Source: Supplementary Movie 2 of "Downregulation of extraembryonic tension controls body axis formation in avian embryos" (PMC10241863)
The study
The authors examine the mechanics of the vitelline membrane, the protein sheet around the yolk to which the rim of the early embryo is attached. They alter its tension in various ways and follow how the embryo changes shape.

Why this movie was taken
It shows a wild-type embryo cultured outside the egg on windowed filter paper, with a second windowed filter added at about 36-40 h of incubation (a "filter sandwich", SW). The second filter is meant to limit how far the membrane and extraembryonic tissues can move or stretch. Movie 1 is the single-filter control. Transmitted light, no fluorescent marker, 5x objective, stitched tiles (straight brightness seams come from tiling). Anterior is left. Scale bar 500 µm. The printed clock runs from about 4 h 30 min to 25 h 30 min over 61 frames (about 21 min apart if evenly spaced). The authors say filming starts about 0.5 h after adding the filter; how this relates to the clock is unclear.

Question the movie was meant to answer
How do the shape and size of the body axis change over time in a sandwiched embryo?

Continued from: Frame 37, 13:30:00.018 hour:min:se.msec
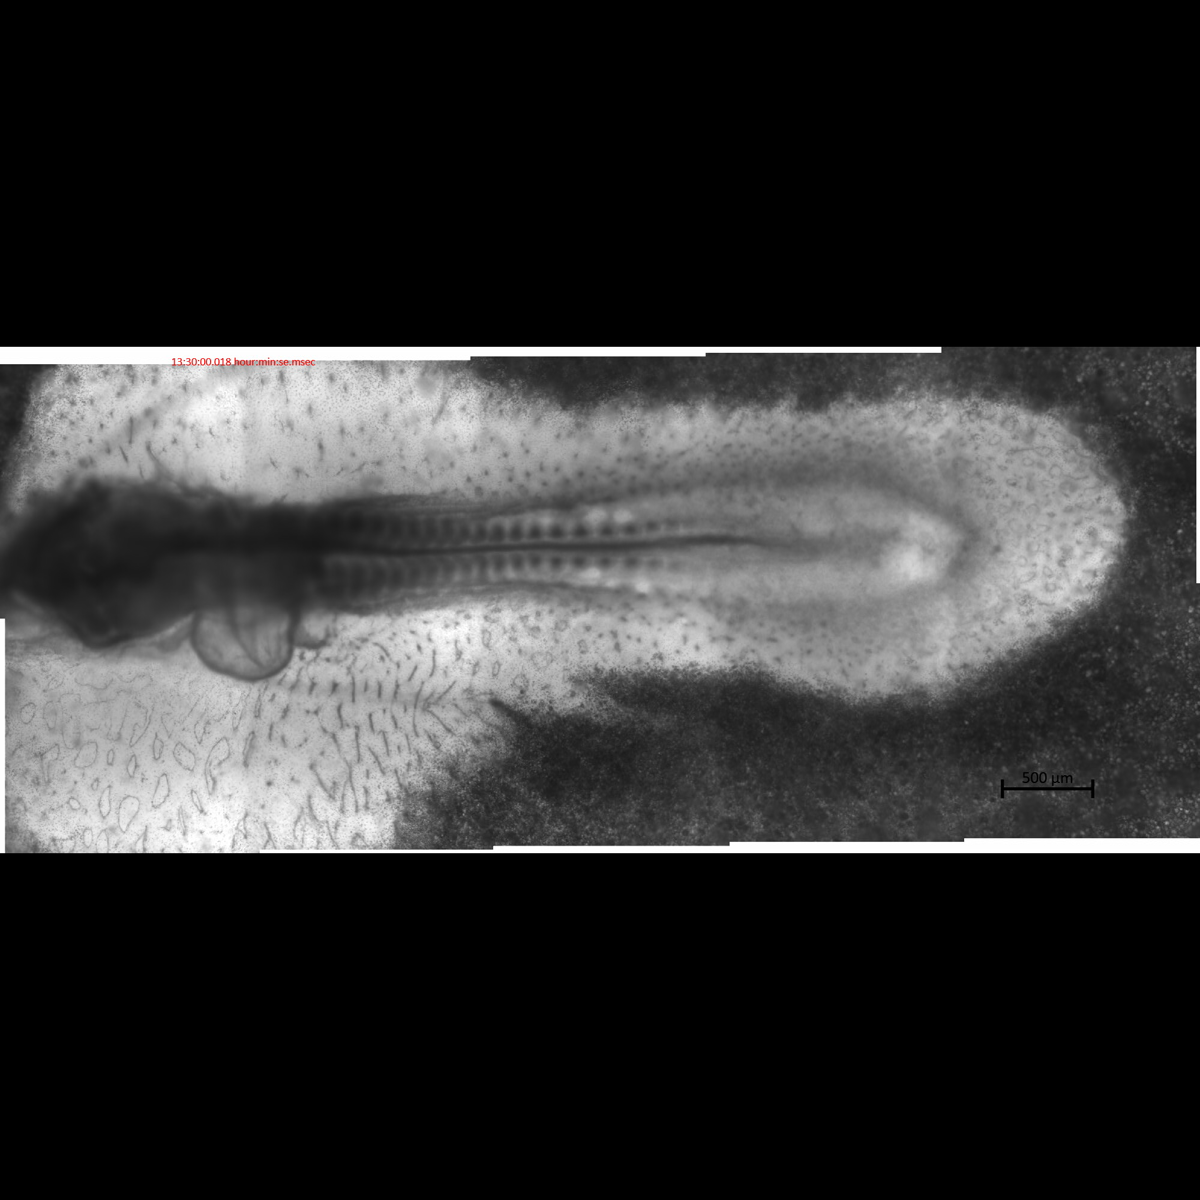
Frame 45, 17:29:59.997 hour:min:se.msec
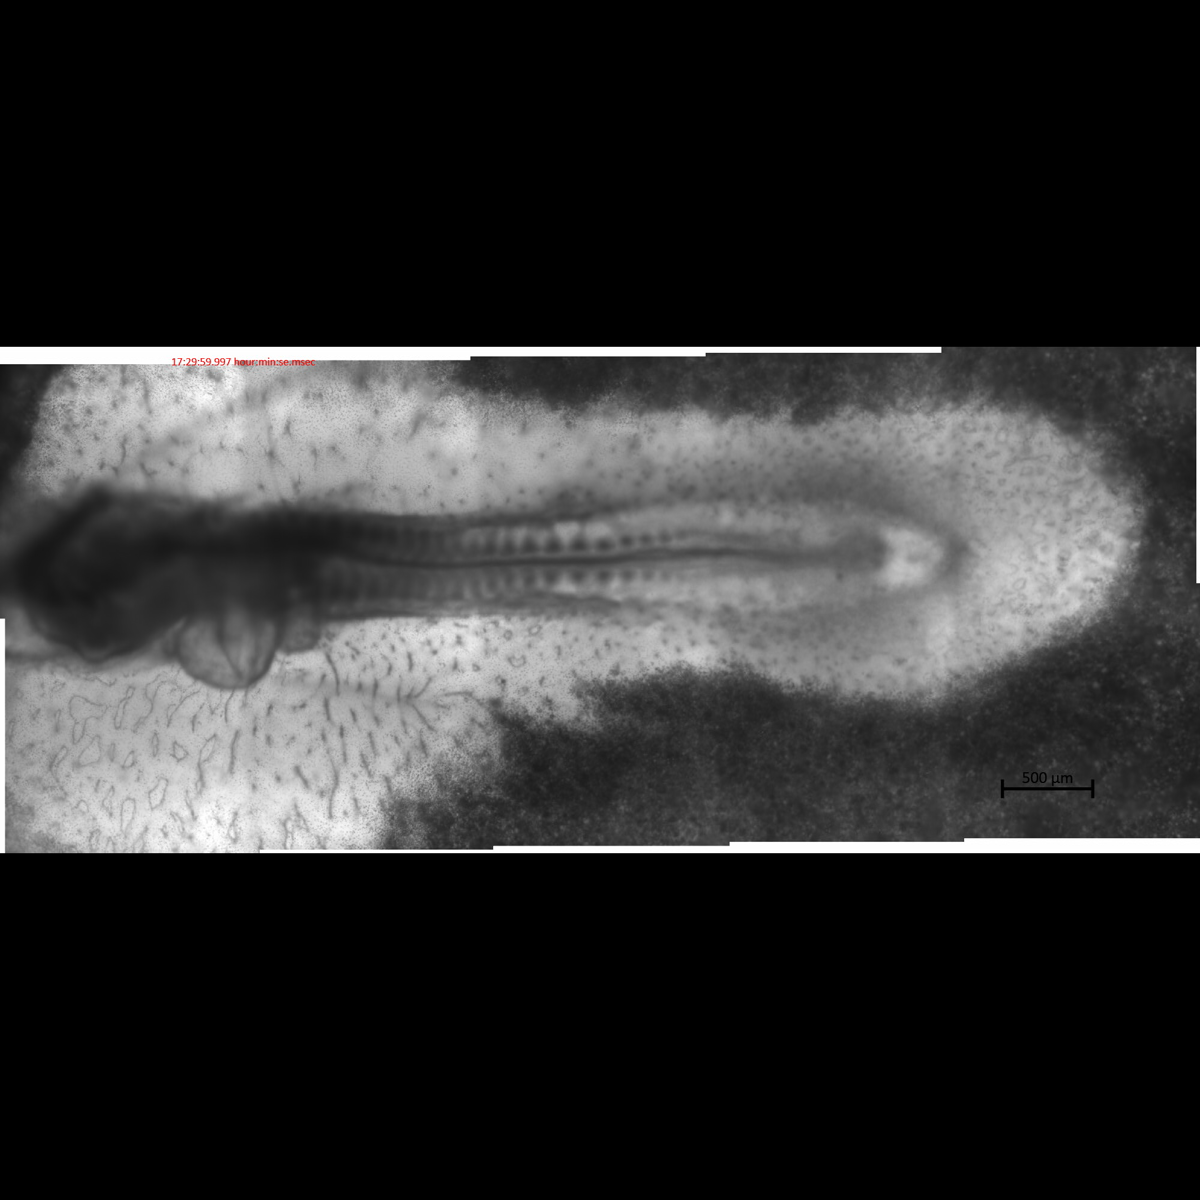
The embryo now lengthens slightly at its rear while the front trunk keeps compacting. Brighter mid-trunk somites move forward about 0.15 mm and the heart only about 0.1 mm, but the tail-end arch stays nearly still. The heart-to-arch distance therefore grows by under 0.1 mm, from about 4.0 mm. The posterior pellucida border also creeps outward about 0.06 mm, mostly after 15 hours, so the earlier inward retraction has stopped or reversed.

Two or three more somite pairs become visible behind the bright ones, so segmentation keeps close to its earlier pace. A rounded end of the axis separates from the arch behind it across a clear gap, and the flanking tissue narrows. This strengthens the reading of a tail bud with a caudal fold.

Between 14 and 15 hours, a small lobe behind the cardiac sac enlarges, probably the heart's inflow region or a body fold. Near the heart the midline bends, and dark tissue obscures the neighbouring anterior somites. The start of head and neck torsion could explain this, but folding membranes or lateral compression remain possible.

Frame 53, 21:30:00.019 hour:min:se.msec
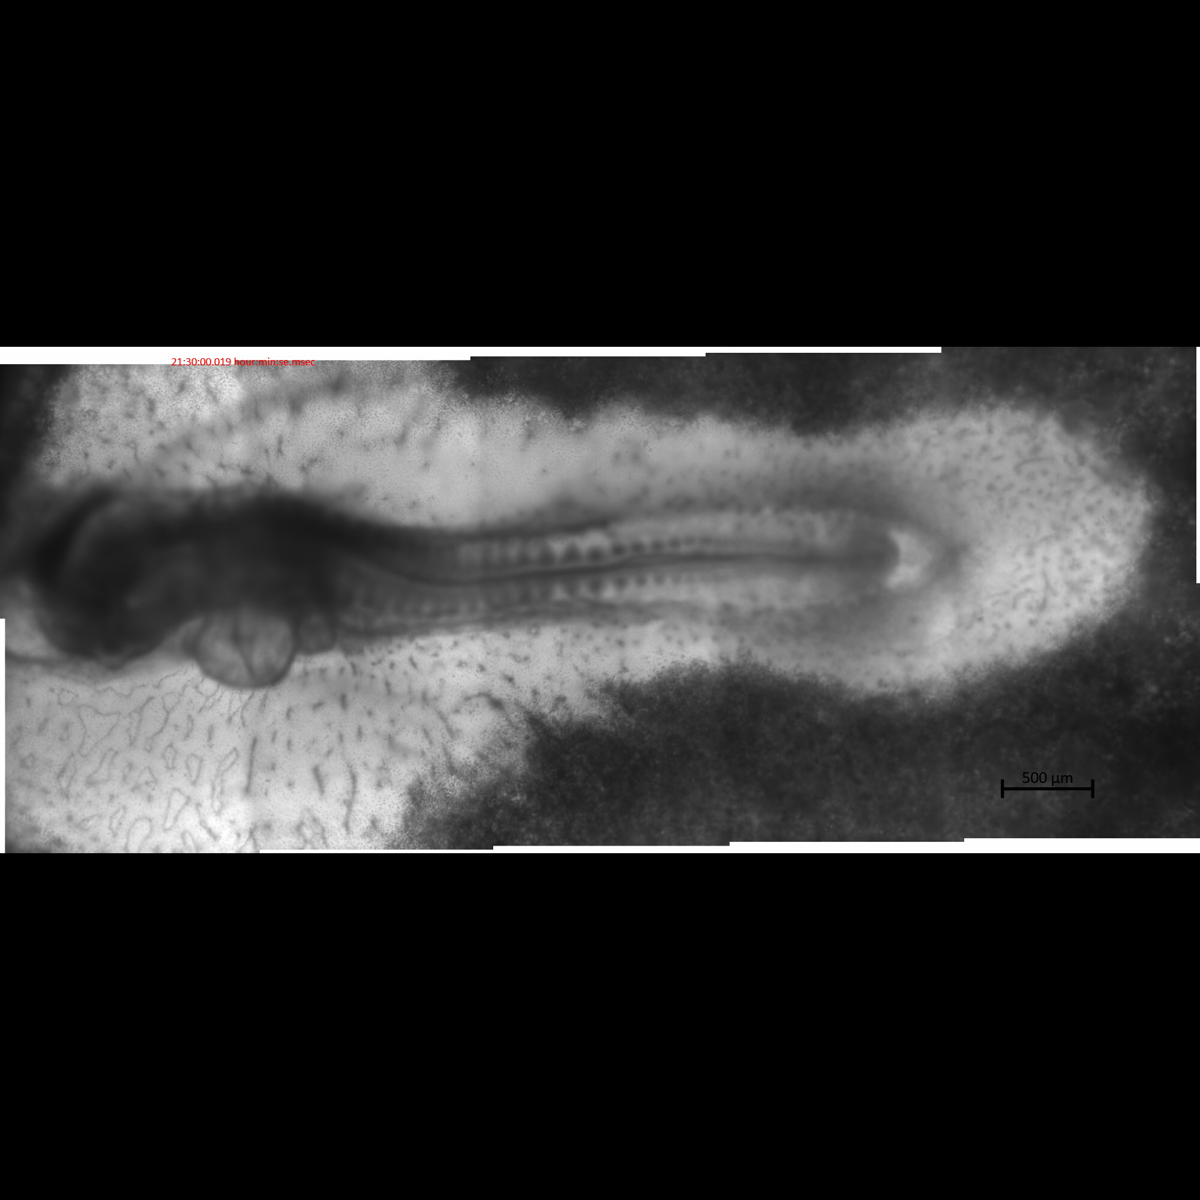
The embryo stops sliding forward and its front reverses: head, heart and neighbouring area opaca move tailward by about 0.1 mm, the opaca slightly more, while the mid-trunk somites barely move. The tissue between them must shorten or bend, and the anterior trunk does bow toward the heart side from about 18–19 hours onward, as dark tissue spreads over the anterior somites opposite. In normal chick development, cervical flexure and torsion turn the head and neck at this age, so this bend is probably partly that. Lengthwise compression buckling a confined axis could add to it, and a side-on view of the head is not yet clear.

The rear keeps growing. The tail bud becomes darker and rounder and advances about 0.07 mm into the gap before the nearly still arch, while the posterior pellucida border again creeps outward. Heart-to-tail-tip length stays about 3.6 mm, so tail growth is offset by shortening or bending in front. The cardiac sac keeps its size. Near the heart, the converging vessel fan becomes less distinct, perhaps because local strain is relaxing.

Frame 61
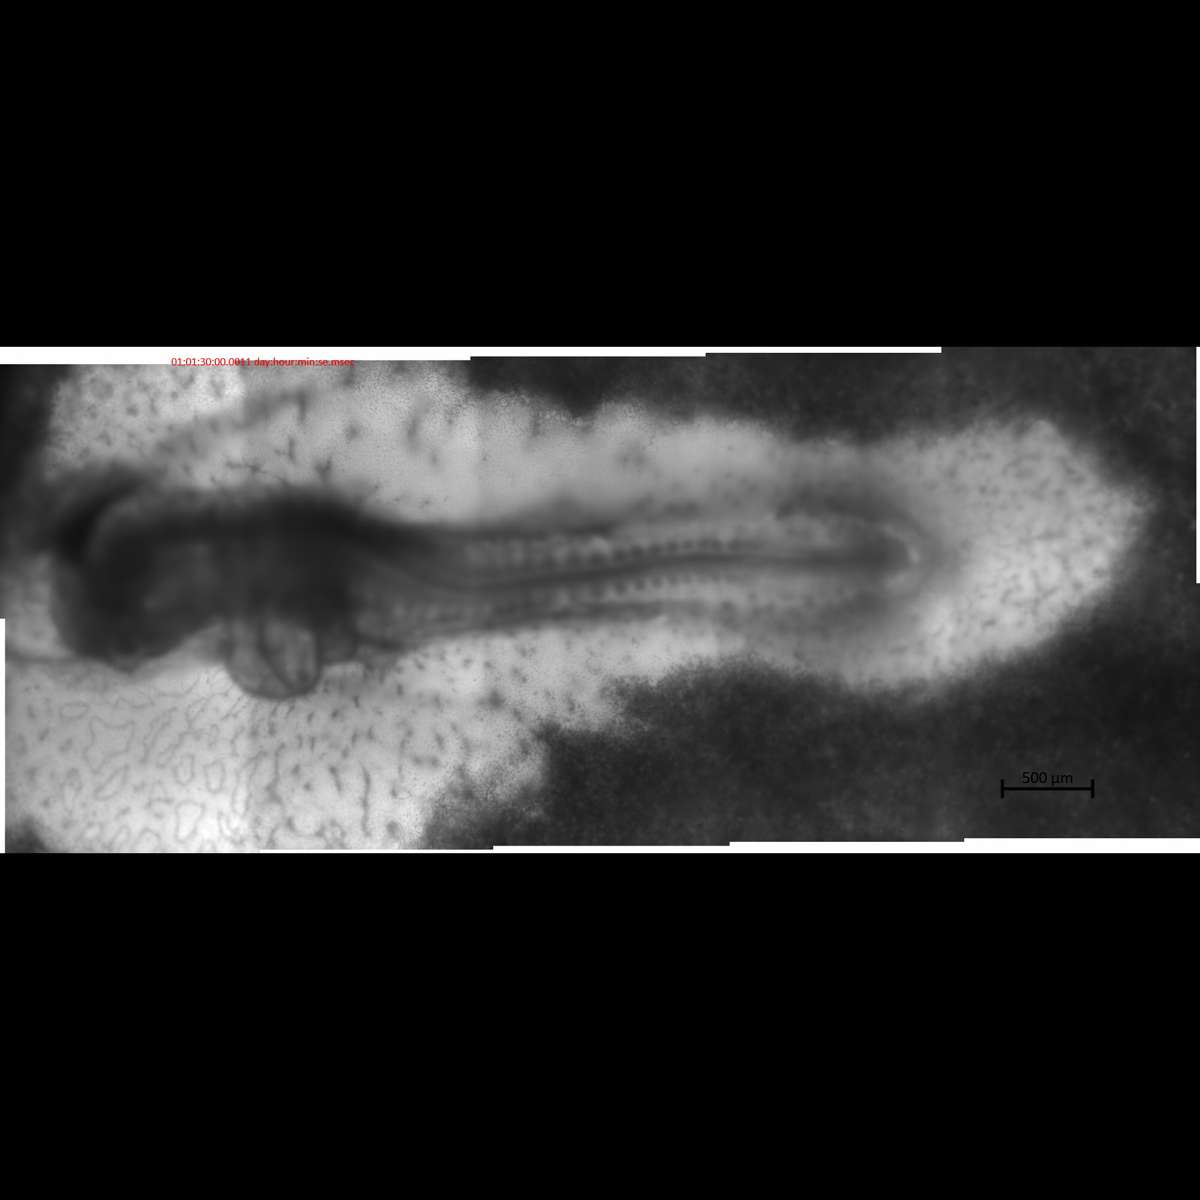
The front of the embryo keeps retreating while its tail grows, so the axis shortens between them. The heart moves steadily tailward by about 0.15 mm, mid-trunk somites by under 0.05 mm and the tail tip by about 0.06 mm, reducing heart-to-tail-tip length from about 3.6 to 3.5 mm. The anterior trunk stays bowed, and a clear gap opens ahead of the head, whose rounded, hooked outline fits continuing flexure and torsion. Axial compression could contribute. The heart-side area opaca retracts tailward too, suggesting shared tissue pull or membrane sliding.

The tail bud nearly closes the gap to the arch, which also appears to edge forward, probably as the caudal fold approaches it. The posterior pellucida border stops creeping outward. A dark cord sharpens behind the cardiac lobe, perhaps a vitelline vein or body fold.

After 30 hours, head to tail tip spans roughly 4.7 mm, against 4.4 mm initially, though the endpoints differ. This small net gain hides two large opposite changes: measured from the youngest somite of the first frame, the tissue behind has grown from about 1.1 to 2.5 mm, while the tissue in front, head included, has shortened from about 3.2 to 2.2 mm. The tail therefore did elongate; compaction and bending in front cancelled most of it.

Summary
A chick embryo builds its axis from head to tail: posterior progenitors supply cells, presomitic mesoderm segments into somites, and the surrounding blastoderm, attached to the vitelline membrane, sets the mechanical load. At −4.5 h, this embryo had about ten or eleven somite pairs and a nearly straight 4.4 mm axis. By −0.5 h its somites had slid forward about 0.5 mm, nearly half of it between −4 and −3 h, while the optic vesicles narrowed. From −0.5 to 9.5 h the area pellucida shrank, blood islands joined into a plexus, the heart region swelled abruptly (1.5–2 h), and the trunk slipped sideways in one jump (4.5–5 h). Until about 17.5 h the somites moved forward faster than the head, heart or tail end, so the front compacted while the rear stretched, with segmentation continuing at roughly one pair per 1.5–2 h. Between 9.5 and 17.5 h, the rear sharpened into a probable tail bud with a caudal fold, while tissue islands between vessels on the heart side aligned. After 17.5 h the tail grew rearward, but the front retreated and the anterior trunk bowed, probably through flexure and torsion. Tension was never visible, so mechanical causes remain inferred.

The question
The axis gained little length, roughly 4.4 mm at −4.5 h and 4.7 mm at 25.5 h, although the endpoints differ and the head is obscured in between. This hides two opposite changes: behind the youngest somite of the first frame the axis grew from about 1.1 to 2.5 mm, while ahead of it the axis shortened from about 3.2 to 2.2 mm. The head narrowed early (optic span 0.9 to 0.75 mm), but the trunk did not simply slim: a given somite pair drew slightly together when young, then spread apart, for example from about 0.18 to 0.31 mm between centres from −0.5 to 13.5 h. The axis began nearly straight and ended bowed anteriorly. In the single-filter control (Movie 1, 16 h), tissue at the rear of the axis moved about 0.5 mm tailward in its first 10 h and the tail extended as a narrow cord; here the rear showed no clear tailward advance until after 17.5 h. That fits the sandwich restraining posterior elongation. The control's somites also slid forward, its older somite pairs also spread, and its head and anterior trunk also bent toward the heart side, so those features are probably largely normal. This compares one embryo of each kind, with different start times; repeats and tension measurements are needed.

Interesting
First, somites shorten along the axis: seven successive lengths shrink by about a quarter between −4.5 and 9.5 h, mostly after −0.5 h. The control's somites shorten by a similar fraction over 14 h, so this is probably normal maturation rather than lost tension. I am sure of the shortening, fairly sure the sandwich is not its main cause; tracking labelled somites in several embryos of each kind would test it.

Second, tissue islands between vessels on the heart side become slender slits converging in a fan (clear by 13.5 h, fading after 17.5 h). Flow or tissue strain may orient vessel remodelling. The alignment is clear, its cause uncertain; imaging blood flow and strain, and stopping the heartbeat, would separate them.

Third, the trunk moves in sudden slips, about 0.2 mm forward between −4 and −3 h and about 0.06 mm obliquely between 4.5 and 5 h, while the surrounding blastoderm near it hardly moves in the second. Release of adhesion to the membrane, a local tear ahead of the head, or disturbance of the culture could do this. I am sure of the jumps, unsure of the cause; beads on the membrane together with labelled tissue would show what slips over what.

